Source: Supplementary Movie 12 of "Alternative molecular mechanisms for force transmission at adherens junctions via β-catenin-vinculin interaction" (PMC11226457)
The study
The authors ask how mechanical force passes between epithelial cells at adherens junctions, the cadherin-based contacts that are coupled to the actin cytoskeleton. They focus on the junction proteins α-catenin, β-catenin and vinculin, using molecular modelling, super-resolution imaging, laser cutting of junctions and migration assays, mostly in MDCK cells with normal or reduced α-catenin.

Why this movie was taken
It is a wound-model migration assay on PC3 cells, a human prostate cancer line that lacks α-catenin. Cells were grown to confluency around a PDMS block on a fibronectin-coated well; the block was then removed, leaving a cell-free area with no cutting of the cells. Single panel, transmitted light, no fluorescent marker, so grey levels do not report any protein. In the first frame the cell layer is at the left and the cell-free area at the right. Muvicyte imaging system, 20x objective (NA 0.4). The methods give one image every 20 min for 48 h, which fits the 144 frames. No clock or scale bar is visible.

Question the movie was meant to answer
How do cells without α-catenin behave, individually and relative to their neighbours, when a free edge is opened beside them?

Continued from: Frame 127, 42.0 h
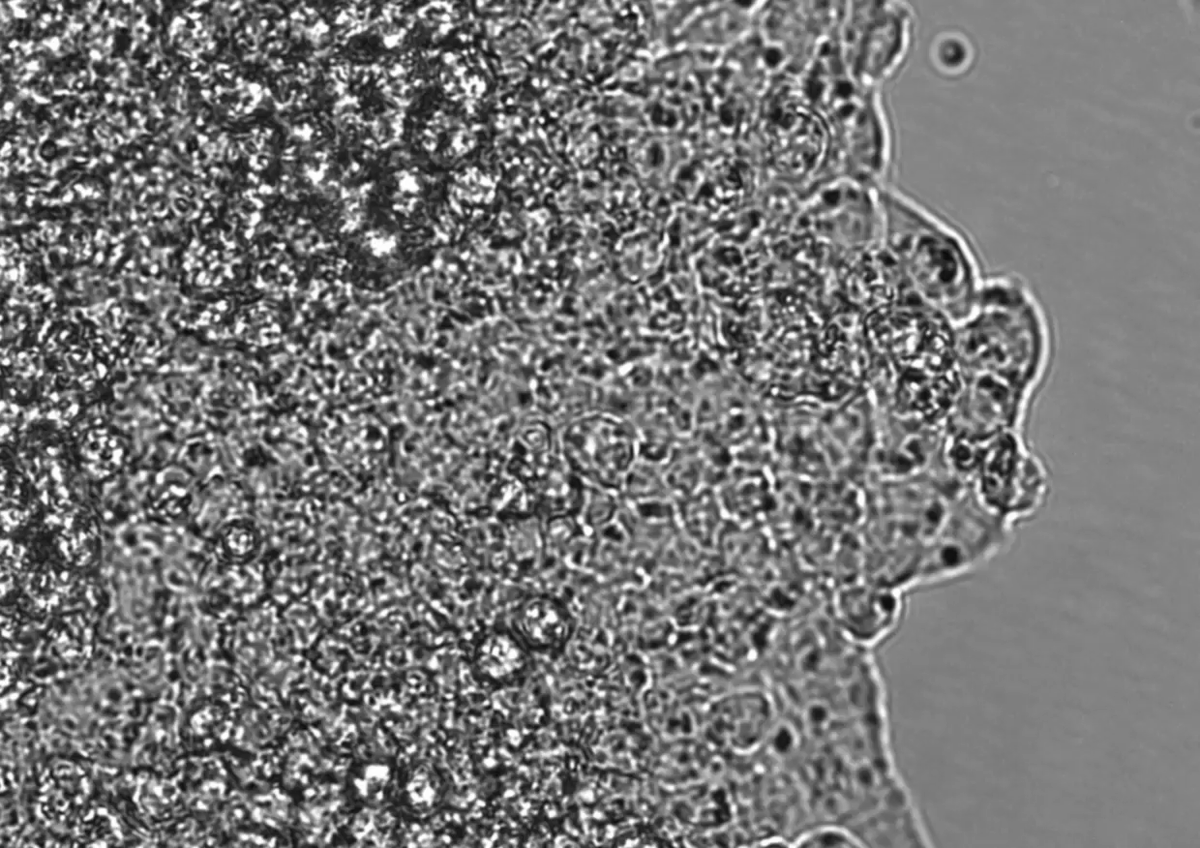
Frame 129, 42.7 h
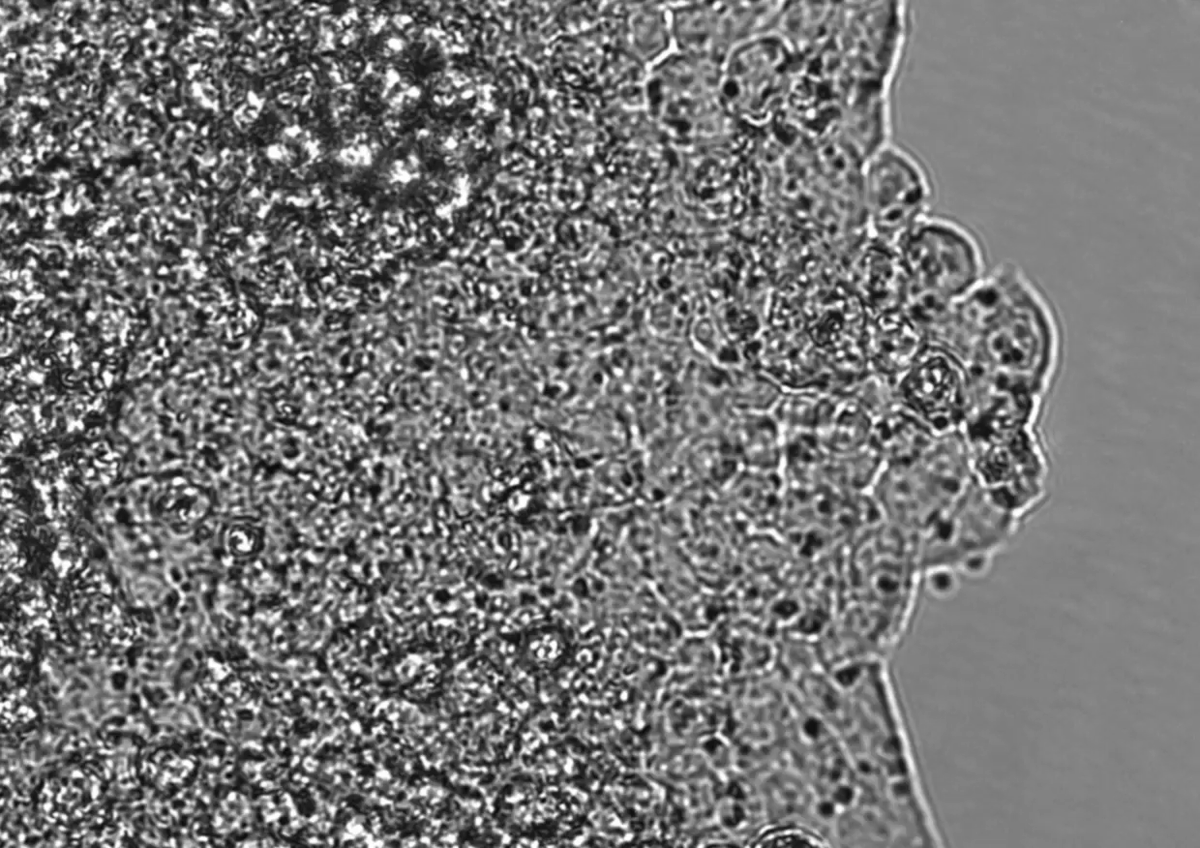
The PC3 margin keeps rounding and flattening cell by cell while the front barely moves. On the notch side of the bulge, the edge that was scalloped at 42.0 h flattens into an almost straight line by 42.7 h. Nearer the tip, a smooth, spread edge swells into one large lobe at 42.3 h, which is replaced by two smaller lobes at 42.7 h. One body becoming two, as in earlier divisions, makes mitosis the likeliest reading, but the swelling was quick and its inner border is hidden, so two neighbours contracting in turn cannot be excluded.

At the tip, the presumed daughters stay as small, dense, attached bodies without clear respreading, so division remains likely but unproven. The adjoining cell loses its rounded shape by 42.7 h and gains an angular, thin edge, probably a new lamellipodium. Just behind, the touching pair no longer reads as two equal cells, only one being sharply spherical; neighbours rounding now seems as likely as division.

On the flank side, the rounded cell at the step flattens and the margin there advances by about a fifth of a rounded-cell diameter. Borders inside the bulge sharpen, probably as cells pull taut or part slightly. No marginal cell is seen to detach.

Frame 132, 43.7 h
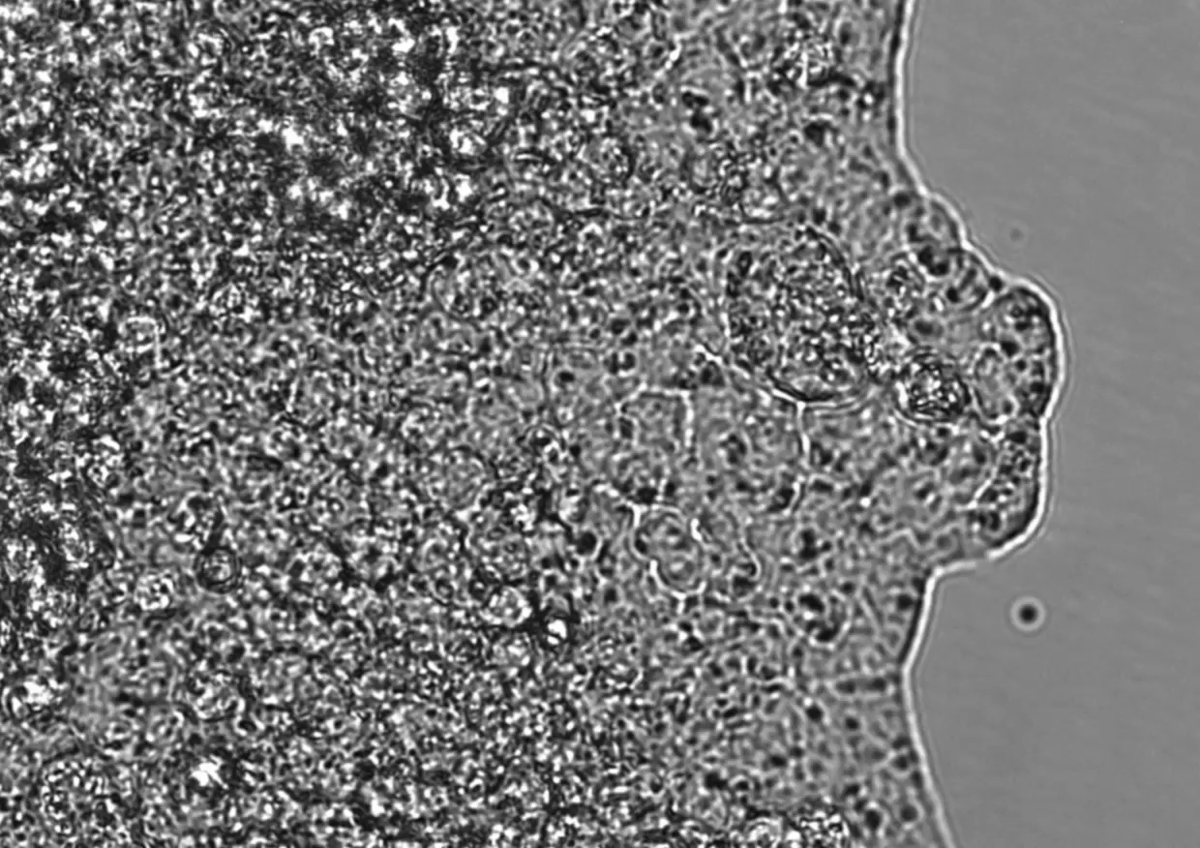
The PC3 tip cells respread and knit the lobed bulge into one smooth arc, with almost no gain at its foremost point. The presumed daughters are still dense at 43.0 h, then merge by 43.3-43.7 h into a broader, flatter front with scattered dark granules. Respreading within about two hours of the candidate division supports it, although I cannot count the cells. The angular tip cell instead rounds into a clear lobe at 43.0 h before flattening into the arc, so its new protrusion was brief.

Beside the tip on the notch side, the two lobes flatten by 43.0 h, as respreading daughters would, and a smaller lobe re-forms by 43.3 h, which needs a separate contraction. Just behind, the spherical cell keeps its outline, while a large, granular oval becomes sharply bounded by 43.7 h, probably a group of cells mounding up together, or one very large cell.

The step between bulge and flank advances by up to a third of a rounded-cell diameter, the flank beyond it by about a sixth, and the margin on the notch side least. No marginal cell is seen detaching.

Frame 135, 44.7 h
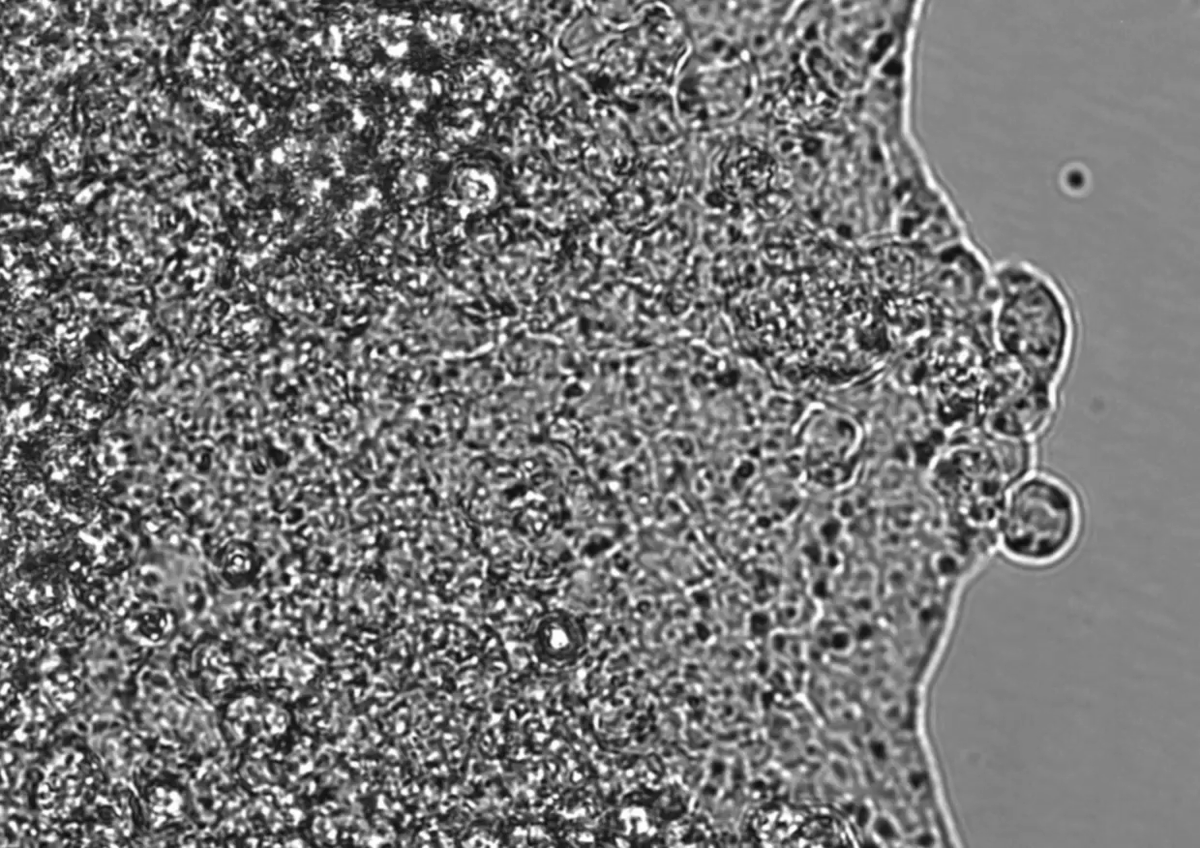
The PC3 tip cells round up again and the arc they had formed breaks apart, so it was only a brief joint state. Two lobes with a sharp border between them stand out by 44.0 h, and by 44.3 h they have become an oval, a rounded cell behind it and a near-sphere. The sphere still projects by 44.7 h, touching its neighbours over what looks like a narrow contact. An isolated sphere that keeps its shape for two frames resembles the earlier cells that went on to divide, so mitotic rounding is likely; cortical contraction, loosened grip on fibronectin and weak junction-actin coupling could all favour the near-separation, but residual adhesion still holds. A daughter of the 42 h candidate would hardly re-enter mitosis within three hours, so either the sphere is another cell or that candidate was not a division.

Meanwhile the neighbours spread. The lobe beside the tip flattens into a straight slope, and on the other side the step between bulge and flank moves out about half a rounded-cell diameter and softens. Behind them, the spherical cell and the granular mound lose much of their outlines, while new rounding appears elsewhere, including deeper behind the margin. No cell detaches.

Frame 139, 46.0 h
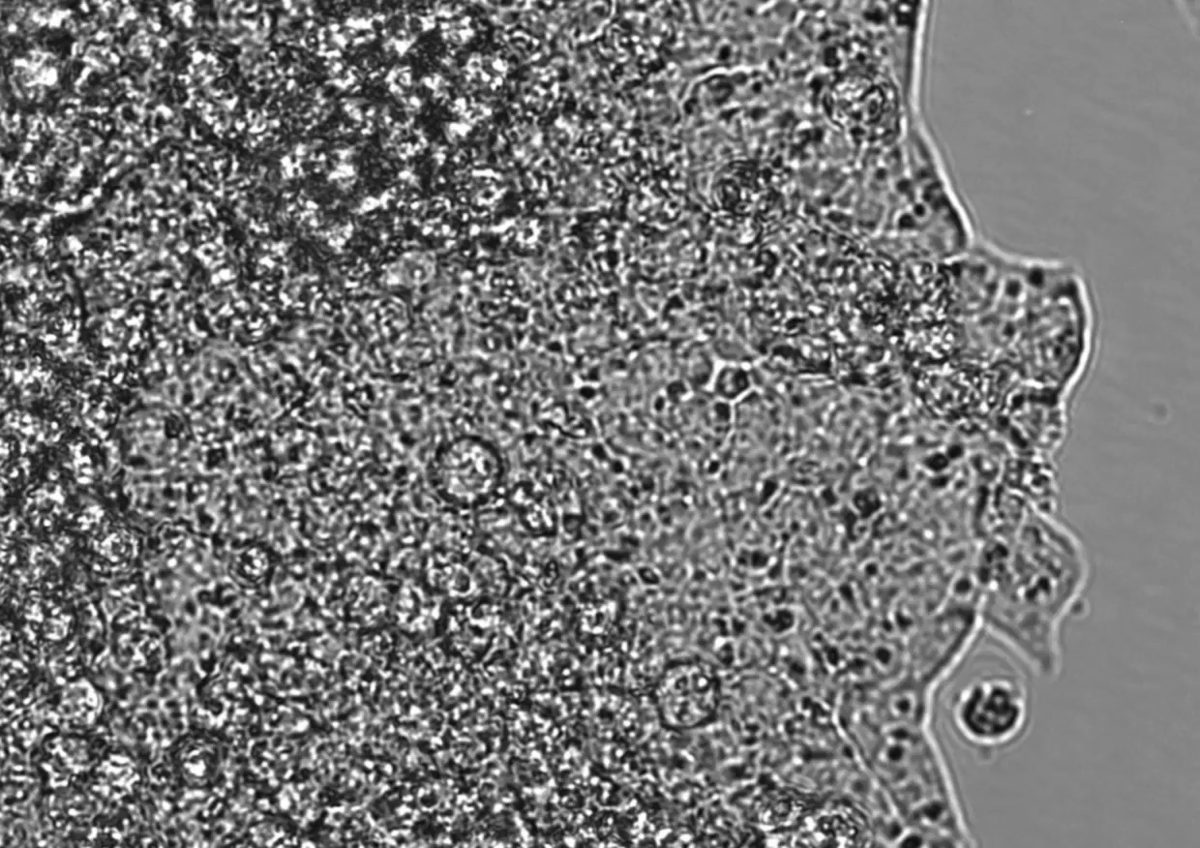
A tip cell probably divides, and both presumed daughters begin spreading at once. The projecting sphere is replaced by two smaller touching bodies with a sharp border by 45.0 h, and by 45.3 h a pointed protrusion extends from them. By 46.0 h a thin, ragged fan with a trailing point occupies the site, probably lamellipodia gripping fibronectin. This sequence fits cytokinesis and respreading better than the 42 h candidate did, though no furrow or chromosomes are resolved. The near-separation was also temporary, since the fan remains joined to the bulge.

The oval tip cell flattens into an angular sheet by 45.3 h and extends slightly, while the margins on either side of the bulge gain little. Behind the tip, rounding again fades in some cells and appears in others.

A dense, granular rounded cell enters from outside the field by 45.3 h and shifts alongside the margin, with a faint clear dome at 45.7 h. It resembles the earlier domed cell and may be dying; because its origin is unseen, it does not show migratory escape.

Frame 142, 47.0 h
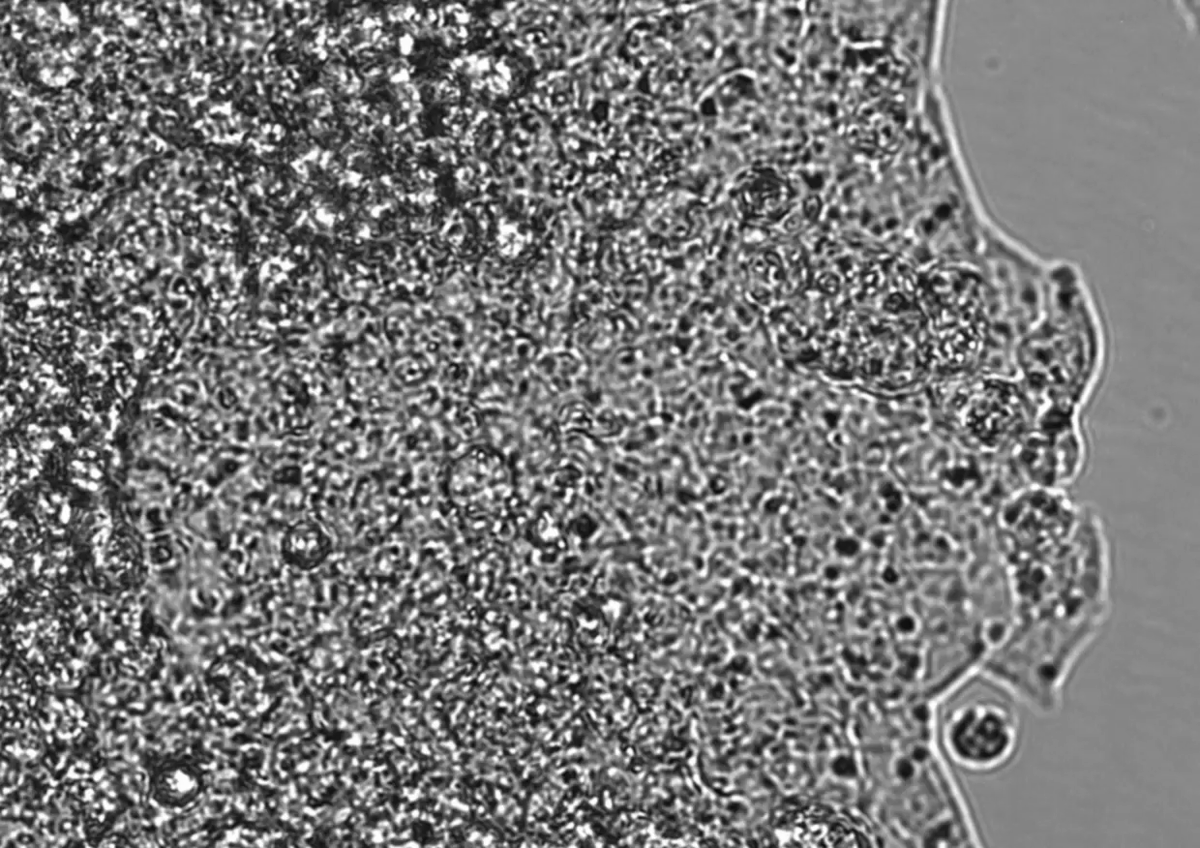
The presumed PC3 daughters keep spreading while a new rounding episode starts around them. Their thin front gains about a third of a rounded-cell diameter and its trailing point extends about half a diameter along the margin, probably by lamellipodial extension over fibronectin. Behind this sheet, a sharp border appears by 46.3 h and rounded, granular bodies stand out by 47.0 h, so cell bodies can contract while their own or neighbouring lamellae stay spread. Two bodies would fit two daughters, but overlap prevents counting.

The angular tip cell becomes a rounded arc, and a small lobe bulges between it and the fan. On the bulge's opposite side, the concave step smooths into a slope as that margin gains about a third of a diameter, probably by spreading with some edge tension. The granular mound sharpens, fades by 46.7 h and sharpens again, while interior borders elsewhere disappear.

The dense free cell stays round without spreading, so it shows no sign of active migration. No marginal cell detaches.

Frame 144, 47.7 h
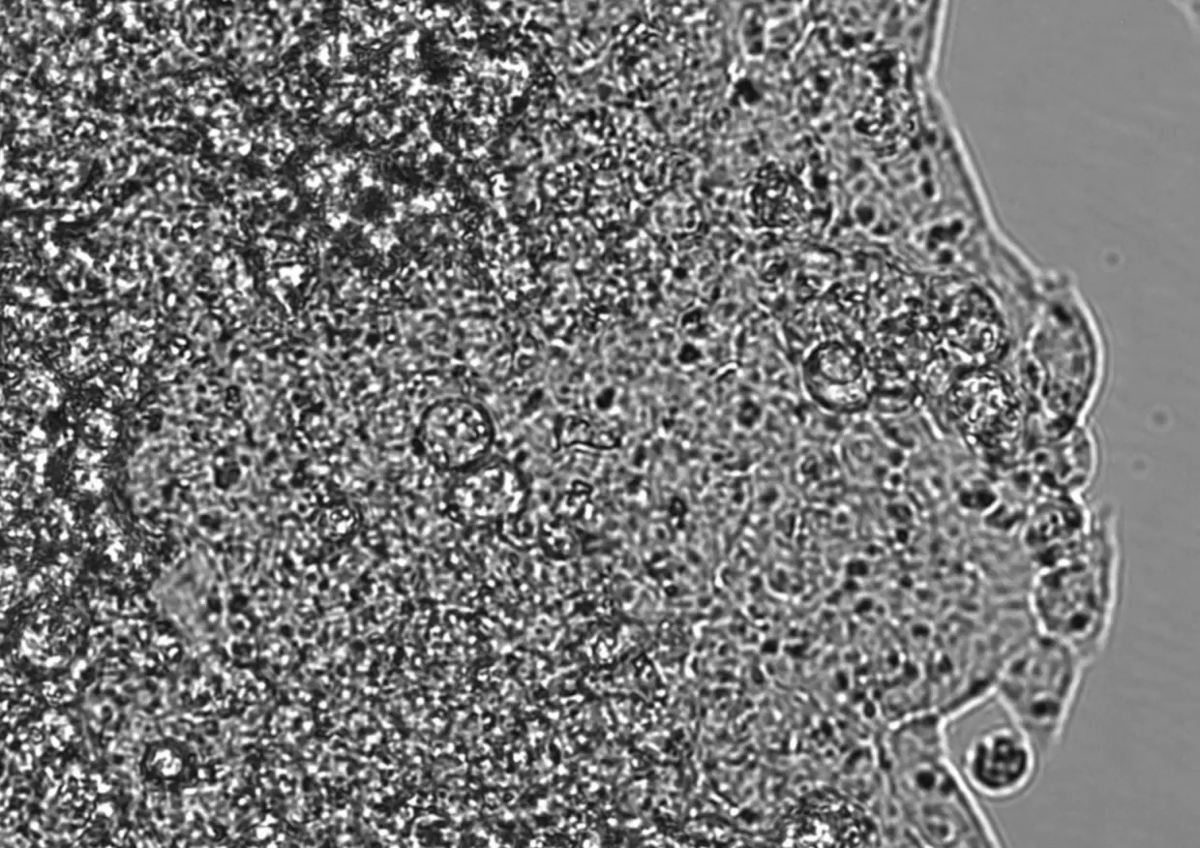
The PC3 cells end the movie as they have behaved throughout, rounding and spreading out of step while the margin stays joined. The presumed daughters' trailing point lengthens into a thin tail by 47.3 h, then broadens, while their bodies round up behind the sheet, one as a sharp oval. Next to them, the edge is almost straight at 47.3 h but splits into lobes again by 47.7 h, probably through renewed cortical contraction.

The granular mound separates into several rounded outlines, supporting a group of cells rather than one giant cell. Deeper inside, a sphere appears beside an already rounded cell; because that cell persists, a neighbour rounding up is more likely than division. A sharpened border runs inward from the angle between fan and flank, perhaps a narrow cleft opening.

The flank beyond gains between a sixth and a half of a rounded-cell diameter. No marginal cell is seen leaving, so lack of α-catenin has not prevented attached advance here, although shape changes remain poorly coordinated. Force transmission itself remains untested.

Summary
PC3 cells probably advance by extending lamellipodia over fibronectin, while weak adhesion and crowding keep them together. The margin is nearly straight at 0 h. By 6 h a two-cell outgrowth leads, and by 12 h neighbours have filled in behind it to form a multicellular bulge. Marginal cells repeatedly round into lobes and flatten again, often within an hour and out of step. Two processes mix: contraction-like rounding without division, sometimes grouped (13.7-14, 39.7 h), and mitosis. In at least six places a sphere is replaced by two touching cells of about 0.6-0.8 times its diameter, which then flatten (9.3, 20.0, 29.0, 35.3, 40.3 and 45.0 h); other candidates are less clear. The mean front speeds up from about 0.13 rounded-cell diameters per hour before 18 h to 0.35 at 30-38 h, then falls to 0.23. The flank catches up late and the notch opens into a gentle slope. By 47.7 h the front has moved roughly ten diameters and remains joined. A dense free cell entering from outside the field never spreads.

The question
Partly. Individually, cells switch between rounded, lobed and spread states, divide in place, and send out short-lived leading protrusions. Relative to neighbours, they are poorly synchronised but stay attached: rounded cells sit behind thin lamellae at 37.0 h, a near-separation at 44.3-44.7 h is reversed, and the margin is still joined at 47.7 h. In the paper's MDCK movies, normal cells advance as fingers with a smooth edge, while α-catenin-reduced cells form rounded, loosely joined chains; this PC3 margin is lobed yet joined, though cell type and imaging differ. Other work reports weak residual adhesion in PC3 that supports collective movement in 3D matrix, yet no stable contacts on a 2D surface (PMC3554680). Interior cells change too much between frames to be followed, so the movie cannot show whether neighbours move together, whether force passes between them, or whether α-catenin loss causes the poor coordination. Those need force measurements, nuclear tracking and α-catenin-restored PC3 cells.

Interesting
Dividing marginal cells balloon far outside the edge, as at 9.0, 28.7 and 44.7 h. In MDCK cells, α-catenin phosphorylation restrains mitotic rounding and strengthens contact with neighbours (PMC11744050), so its absence might exaggerate ballooning here. The divisions are fairly secure, the link is a guess. A DNA label with α-catenin rescue would test it.

Rounding is sometimes grouped: about seven cells formed a cobblestone cluster at 39.7 h and largely respread by 40.7 h, too many for mitosis alone. A shared contractile or adhesion cue could trigger this. Live myosin and RhoA reporters, with ROCK inhibition, would test it.

A dense, granular interior becomes extensive behind a flatter marginal zone (26.7-47.7 h). The cells may be piling into layers, so that crowding or proliferation supplies the advance; accumulated debris or dying cells could look similar. I am moderately sure of the zoning and unsure of its cause. Confocal depth stacks, EdU and death markers, and blocking proliferation would separate these.

